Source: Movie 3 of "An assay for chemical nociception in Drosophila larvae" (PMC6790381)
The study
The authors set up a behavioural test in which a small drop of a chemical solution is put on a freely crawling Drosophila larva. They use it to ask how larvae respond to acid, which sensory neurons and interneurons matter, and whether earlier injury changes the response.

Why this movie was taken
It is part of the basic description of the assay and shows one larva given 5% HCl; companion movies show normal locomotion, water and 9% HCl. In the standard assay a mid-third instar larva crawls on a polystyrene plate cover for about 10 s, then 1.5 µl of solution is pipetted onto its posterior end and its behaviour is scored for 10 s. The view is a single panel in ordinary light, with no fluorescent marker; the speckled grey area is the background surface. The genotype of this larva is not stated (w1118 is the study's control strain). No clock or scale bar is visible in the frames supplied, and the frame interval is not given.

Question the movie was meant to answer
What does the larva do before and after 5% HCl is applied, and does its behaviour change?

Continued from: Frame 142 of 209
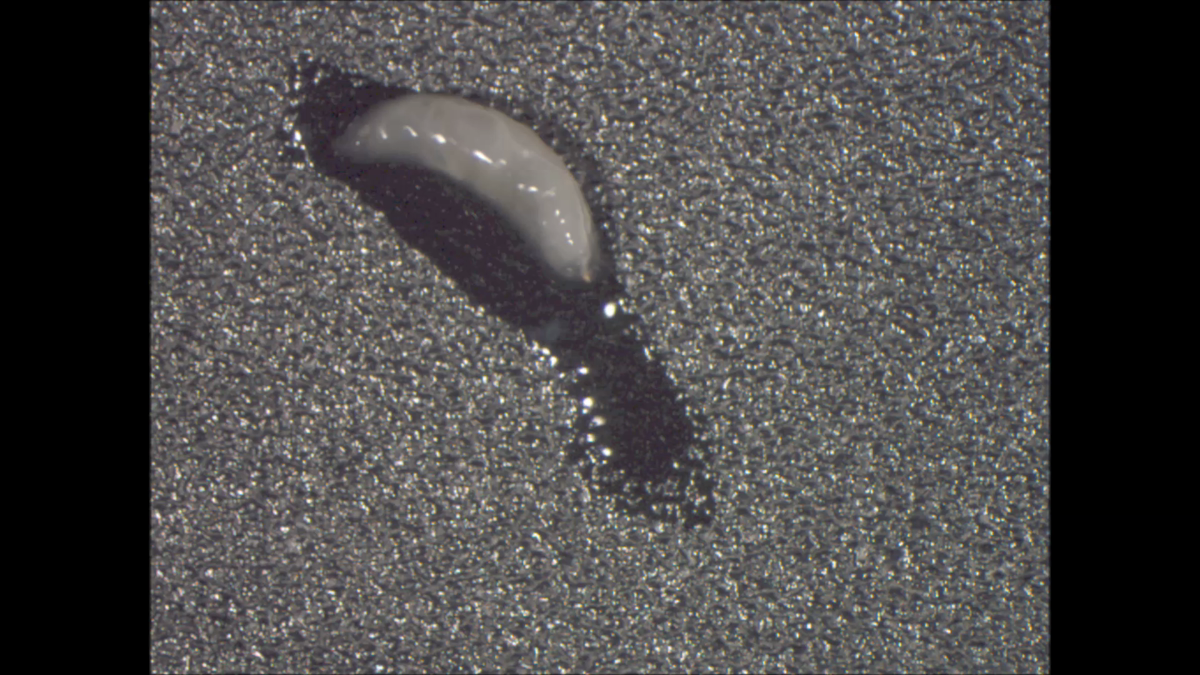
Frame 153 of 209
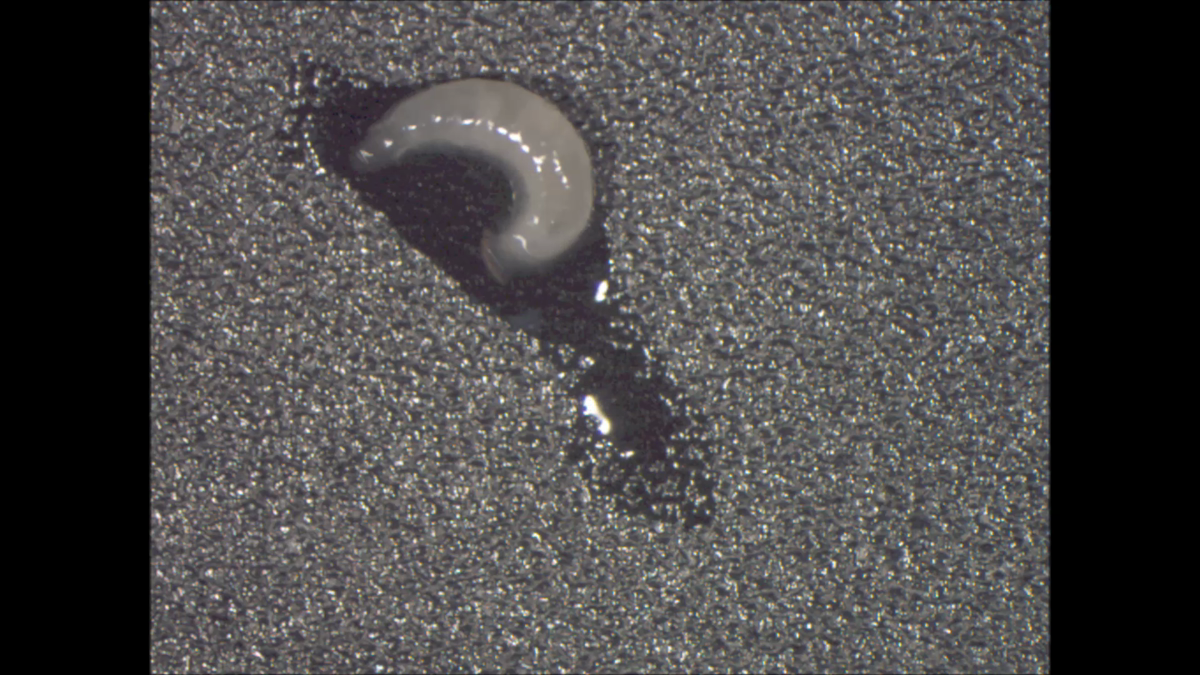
The larva tightens its C-bend into a hook and probably keeps turning about its long axis. The bend deepens gradually at first, then the tail swings sharply toward the head in the last few frames. The tinted spiracles stay at the outer corner of the tail, drop from view, and reappear at its tip, now facing into the curve. No paired trunks show on the smooth upper surface. If the dorsal side has passed underneath, the ventral side is now largely uppermost and the roll is well past a quarter turn. Tail curling alone could also redirect the spiracles, so a full rotation remains unproven.

The bend keeps the same direction throughout. If the body is turning, successive muscles around its circumference must take over on the inner side; in other work, such circumferential contraction drives larval rolling. The larva gains little sideways distance and stays in the acid, perhaps because it slips on the wet surface.

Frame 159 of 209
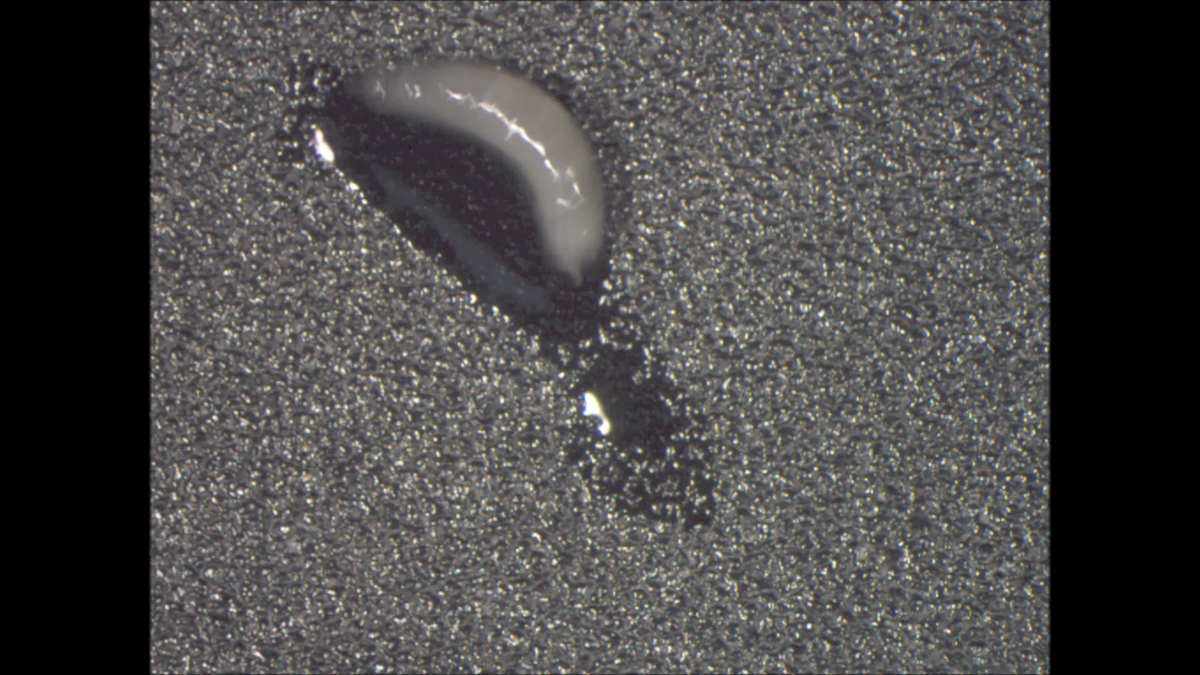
The larva releases its hook and opens into a shallow arc, probably while still turning about its long axis. The tail swings back first, as the head starts to lengthen; the front then lifts out of the curve toward the convex, original right side, and the midbody follows slightly. Longitudinal muscles on the inner curve must be relaxing or being outpulled by those opposite, letting pressurised body fluid lengthen the trunk.

The spiracles go from a broad tinted edge, seen low under the tail, to a narrow point at the tail tip, as expected if the pair turns edge-on, though changed tilt or retraction could do the same. Closely spaced transverse folds appear briefly along the upper surface, from the head back, then give way to one long reflection. With the tracheal trunks still out of sight, these are probably ventral denticle belts rolling past, which would put the belly uppermost, though cuticle wrinkling could look similar. The trunks have not yet come back into view, so a full roll isn't shown. The larva has shifted modestly sideways but remains within the wet patch.

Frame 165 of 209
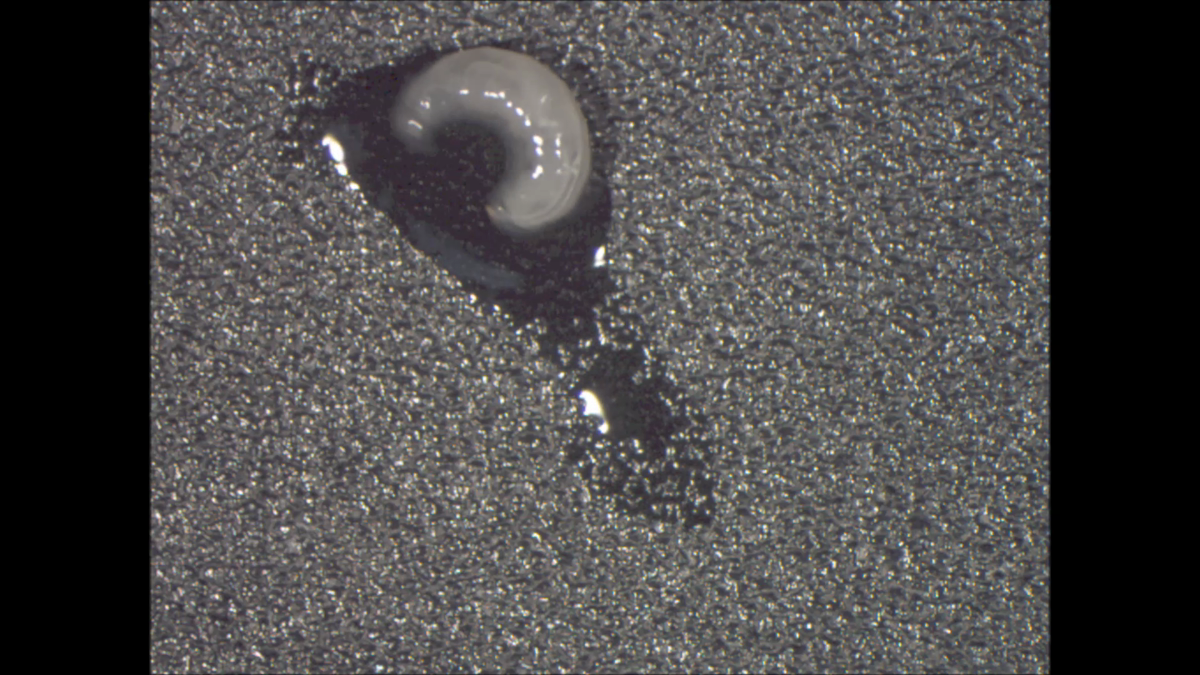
The larva has probably completed its first full roll, because the paired tracheal trunks come back into view. They reappear on the upper surface of the rear segments, near mid-width, then slide toward the outer, convex flank, where they lie side by side joined by a short cross-link and run back to the spiracles. That is the path the dorsal side took when the roll began: from the top, outward and out of sight. A quick rock backward would instead bring the trunks in over the outer edge, which isn't seen, though motion blur just before they appear means it can't be strictly excluded. One turn takes about 25 frames.

The larva also contracts back into a tight C, so the opening at frame 159 was a brief release within continuing escape. The tail curls in first and fast, then the head draws back and hooks toward it. Longitudinal muscles on the inner side shorten again, but if the body has turned these are successive muscles around its circumference; in imaged rolls, activity travels around each segment and peaks in the inner curve (PMC13615696).

The midbody presses slightly outward and the wetting spreads with it, so the larva remains in the acid.

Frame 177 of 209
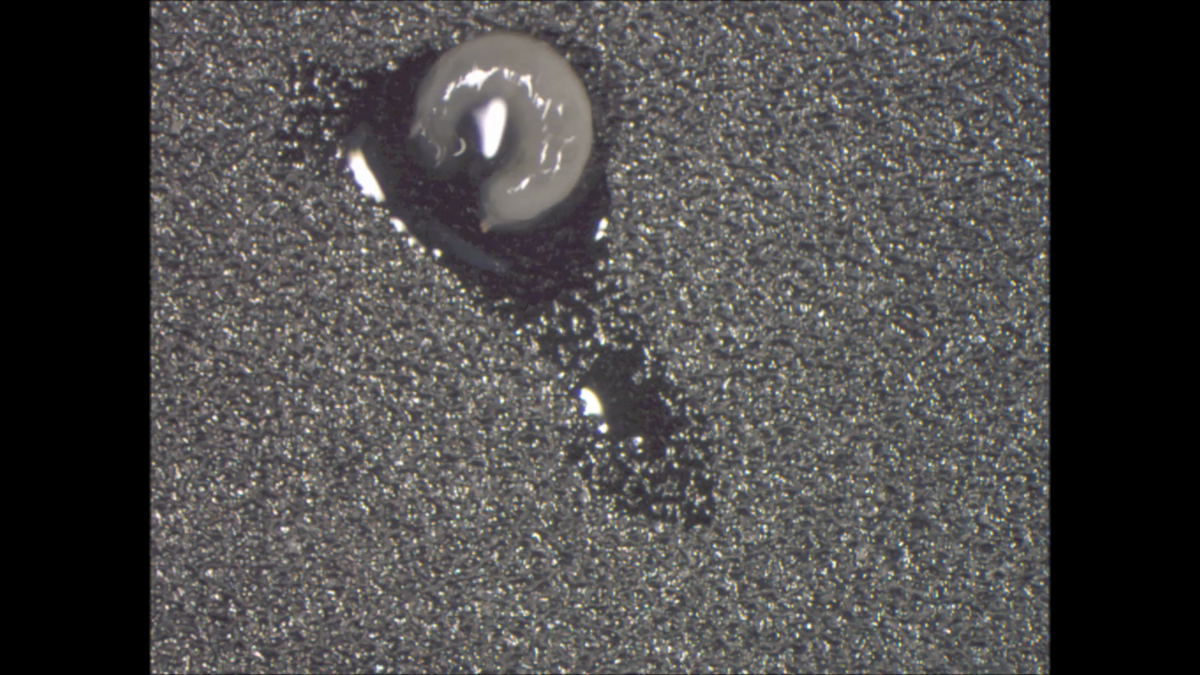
The larva holds its tight C briefly, then curls further into an almost closed ring while its dorsal side turns underneath again. The paired tracheal trunks, on the outer rear flank at first, slide to its edge and are lost from view about halfway through the interval. This continues the top-to-outer movement seen just before, so the body is still turning the same way, now into a second roll.

The front segments lead the curling, bending down and then hooking inward toward the tail, fastest in the last few frames. The smooth row of reflections breaks into irregular transverse wrinkles as longitudinal muscles on the inner side probably shorten and fold the cuticle. Liquid gathers inside the curl while the far wet margin draws in, so capillarity probably holds acid against the head and inner flank, prolonging nociceptor exposure.

The spiracles change from a flattened inner corner of the tail to a projecting point, as the tail tip turns or extends. The strong curling has not freed the larva: it gains little sideways distance and stays in the acid, probably because the wet plate lets it slip.

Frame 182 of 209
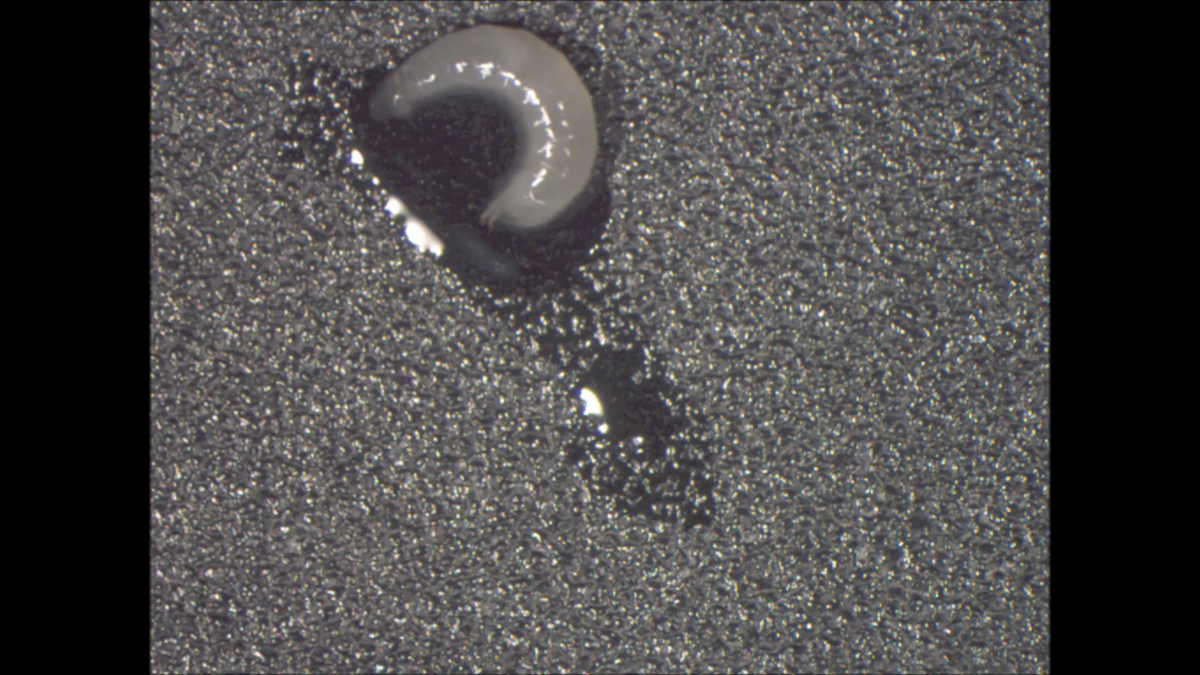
The larva releases the ring, mainly from the front: its head uncurls quickly away from the tail, then reaches forward until it lies close to the edge of the wet patch. The tail stays nearly in place and the body keeps a C-bend in the same direction, so this is a partial release like the one at frame 159, not recovery. Inner-side longitudinal muscles of the front segments probably relax first, letting body fluid lengthen and slim the front, while those farther back stay shortened. That makes a second curl-and-open cycle, which supports repeated motor drive, though the cord's rhythm can't be read from posture alone.

The spiracles change from one point to two distinct prongs. The tail has probably turned slightly about its axis, separating the pair in view, but protrusion or clearer liquid could do the same. The tracheal trunks, which had slipped over the outer edge, stay out of sight, so the dorsal side is probably still underneath, partway through the second roll. As the curl opens, liquid spreads across its hollow, leaving the inner flank in acid.

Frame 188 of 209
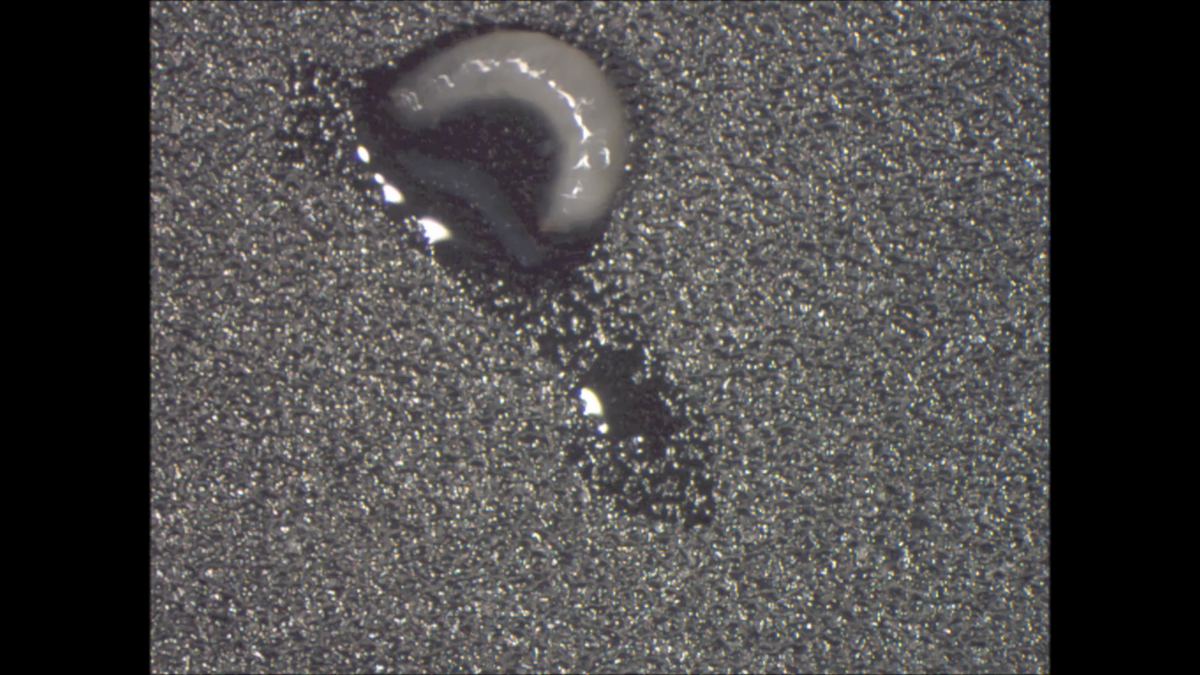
The larva now shifts its whole C sideways toward the convex, original right side, the clearest sideways movement since the first C-bend formed. The tail and midbody move steadily by roughly half a body width while the bend keeps its direction. The head first reaches to the wet edge, completing the release seen before, then pulls back in the last few frames as its longitudinal muscles probably shorten again.

Evenly spaced transverse folds cross the upper surface during the shift, then give way to a more continuous reflection, while the spiracles change from two prongs to a flattened, tinted inner corner of the tail. With the tracheal trunks still hidden, the folds are probably ventral denticle belts, so the belly is up in this half of the roll; wrinkling remains possible. The direction of travel fits too: a body whose upper surface turns outward should roll toward its convex side, as a wheel does.

The outer flank pushes the wetting outward, so the larva carries acid with it rather than escaping, and nociceptor drive probably continues.

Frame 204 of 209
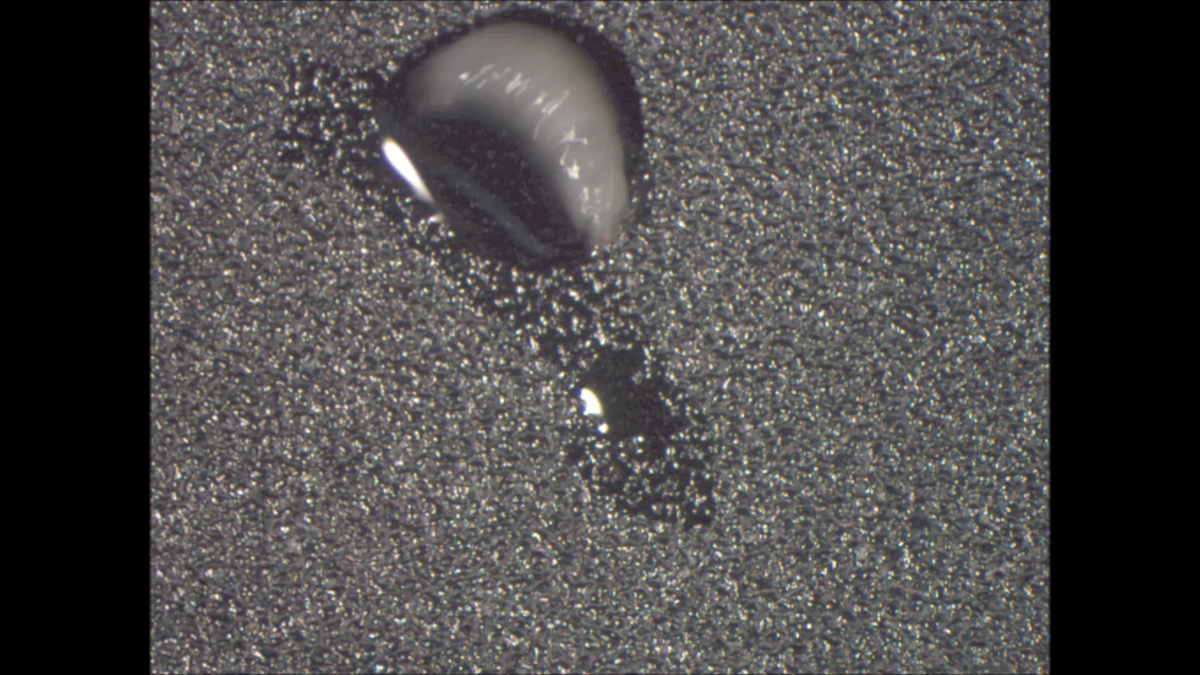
The larva brings its tracheal trunks into view a second time, so it has probably completed another full roll in the same direction. As the tail curls in, the pair emerges at the spiracles, crosses the upper surface of the rear segments, and settles on the outer flank, where the two tubes and the cross-link between them are plain. They then slip to the outer edge as the body opens. Each time, the dorsal side passes from the top outward, which is hard to explain by rocking back and forth. The second turn takes about 30 frames, close to the first.

The larva first contracts quickly into a tighter, smooth C, hooking the tail inward, and holds it with little change. Then the tail swings out and, in the last few frames, the whole trunk springs into a shallow arc. Inner-side longitudinal muscles are probably relaxing while those opposite contract, though motion blur exaggerates the trunk's width. Transverse folds return to the upper surface as the trunks reach the edge, probably ventral denticle belts turning up again.

The convex flank has carried the wet edge outward and only now pulls back from it, so the larva is still in acid.

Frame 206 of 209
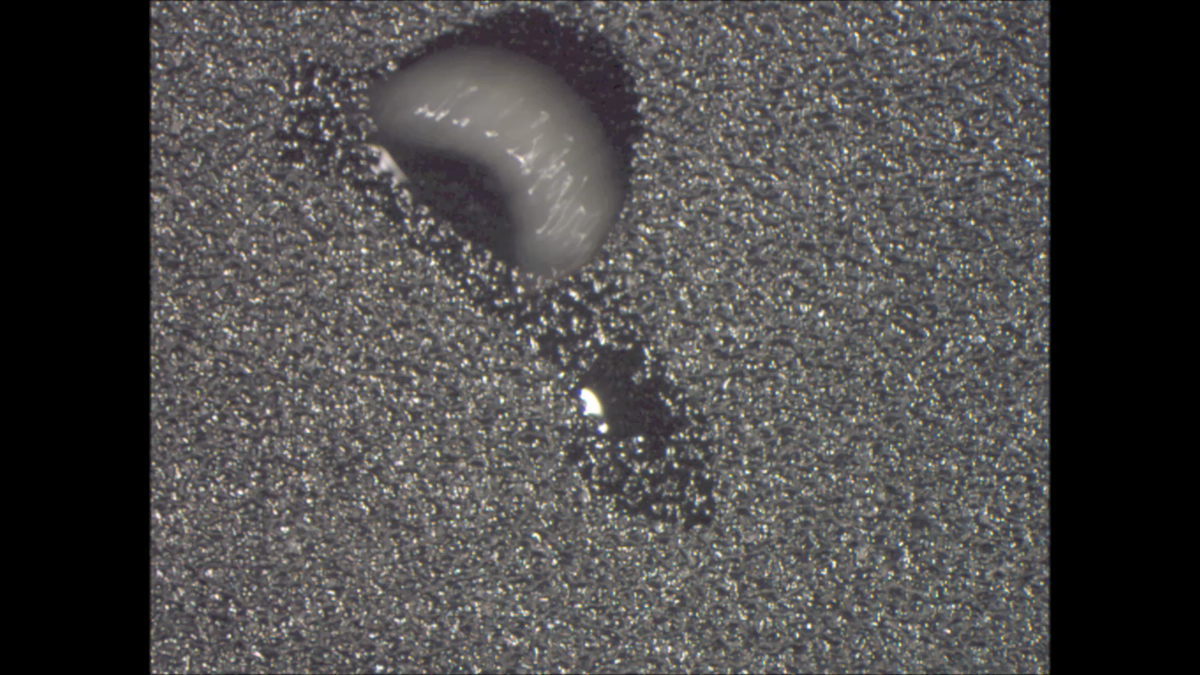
The larva throws its whole arched body toward its concave side, the original left, in just two frames. Head, midbody and tail move together, by roughly two-thirds of a body width, the reverse of the slower shift at frame 188. A broad wet strip opens behind the convex flank and the liquid-filled hollow shrinks, so this is real displacement, although soft edges show that motion blur widens the trunk.

Oblique, fairly evenly spaced folds now cross the rear half, and the projecting spiracle point gives way to a blunt, faintly tinted tail end. The tracheal trunks, last seen at the outer edge, have gone. The dorsal side has therefore probably turned under, bringing ventral denticle belts uppermost and starting a third roll; tail retraction and cuticle wrinkling could look similar.

The throw runs against the direction in which this rolling should carry the body. The larva is probably slipping or recoiling on the wet plate as the bend springs open, perhaps helped by surface tension, or adding a thrash to the roll. The head and tail still touch wetted plate.

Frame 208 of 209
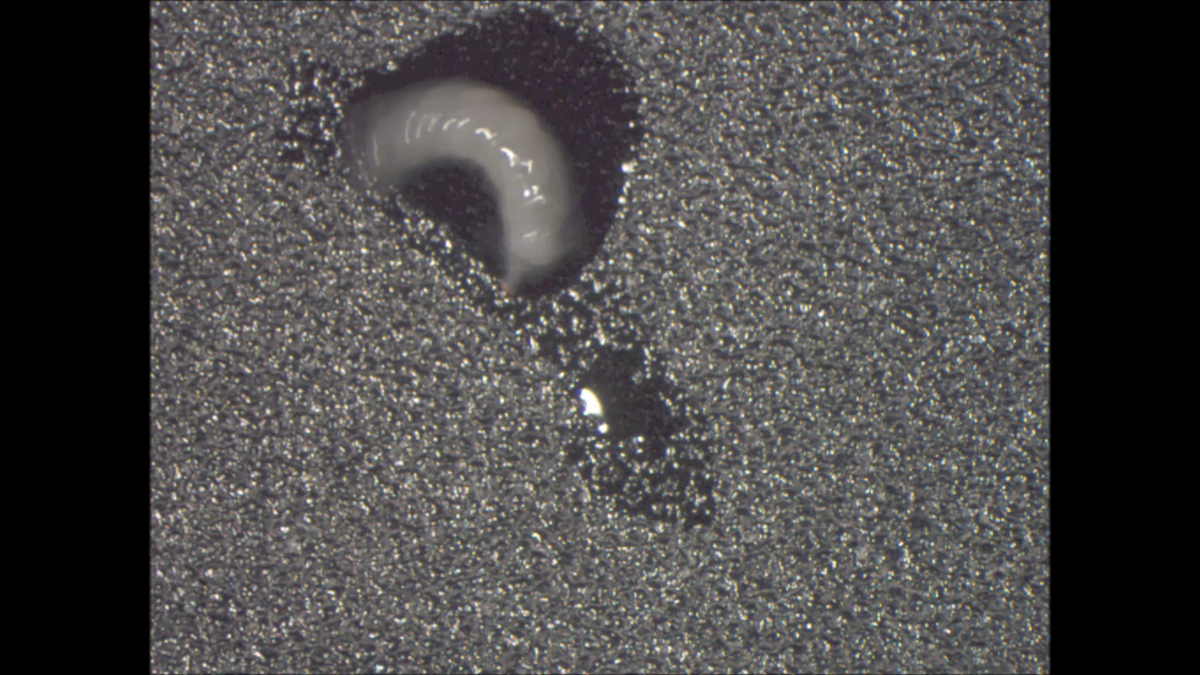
The larva continues the fast throw toward its concave side, losing the ground its rolling had gained. Both flanks and the tail move that way by about half a body width, and the wetted gap behind the convex flank grows to more than a body width. The body now lies about where it was when the first C-bend formed. Because this opposes the direction of the earlier rolls, it is probably a slip or recoil on the wet plate, with surface tension perhaps drawing the animal back, rather than the roll's own lateral travel. The head reaches further out and the C keeps its direction.

The tinted spiracles reappear as a projecting point at the tail's inner corner, and the oblique rear folds give way to a single row of short reflections. A similar spiracle position preceded the trunks' last return, so the third turn is probably under way, though re-extension of a retracted tail could explain the change and the trunks are not in view.

Near the movie's end, then, this larva has gone from crawling, through delayed head movements, to vigorous curling and repeated rolling. It is still in acid, and one animal cannot identify the neurons responsible.

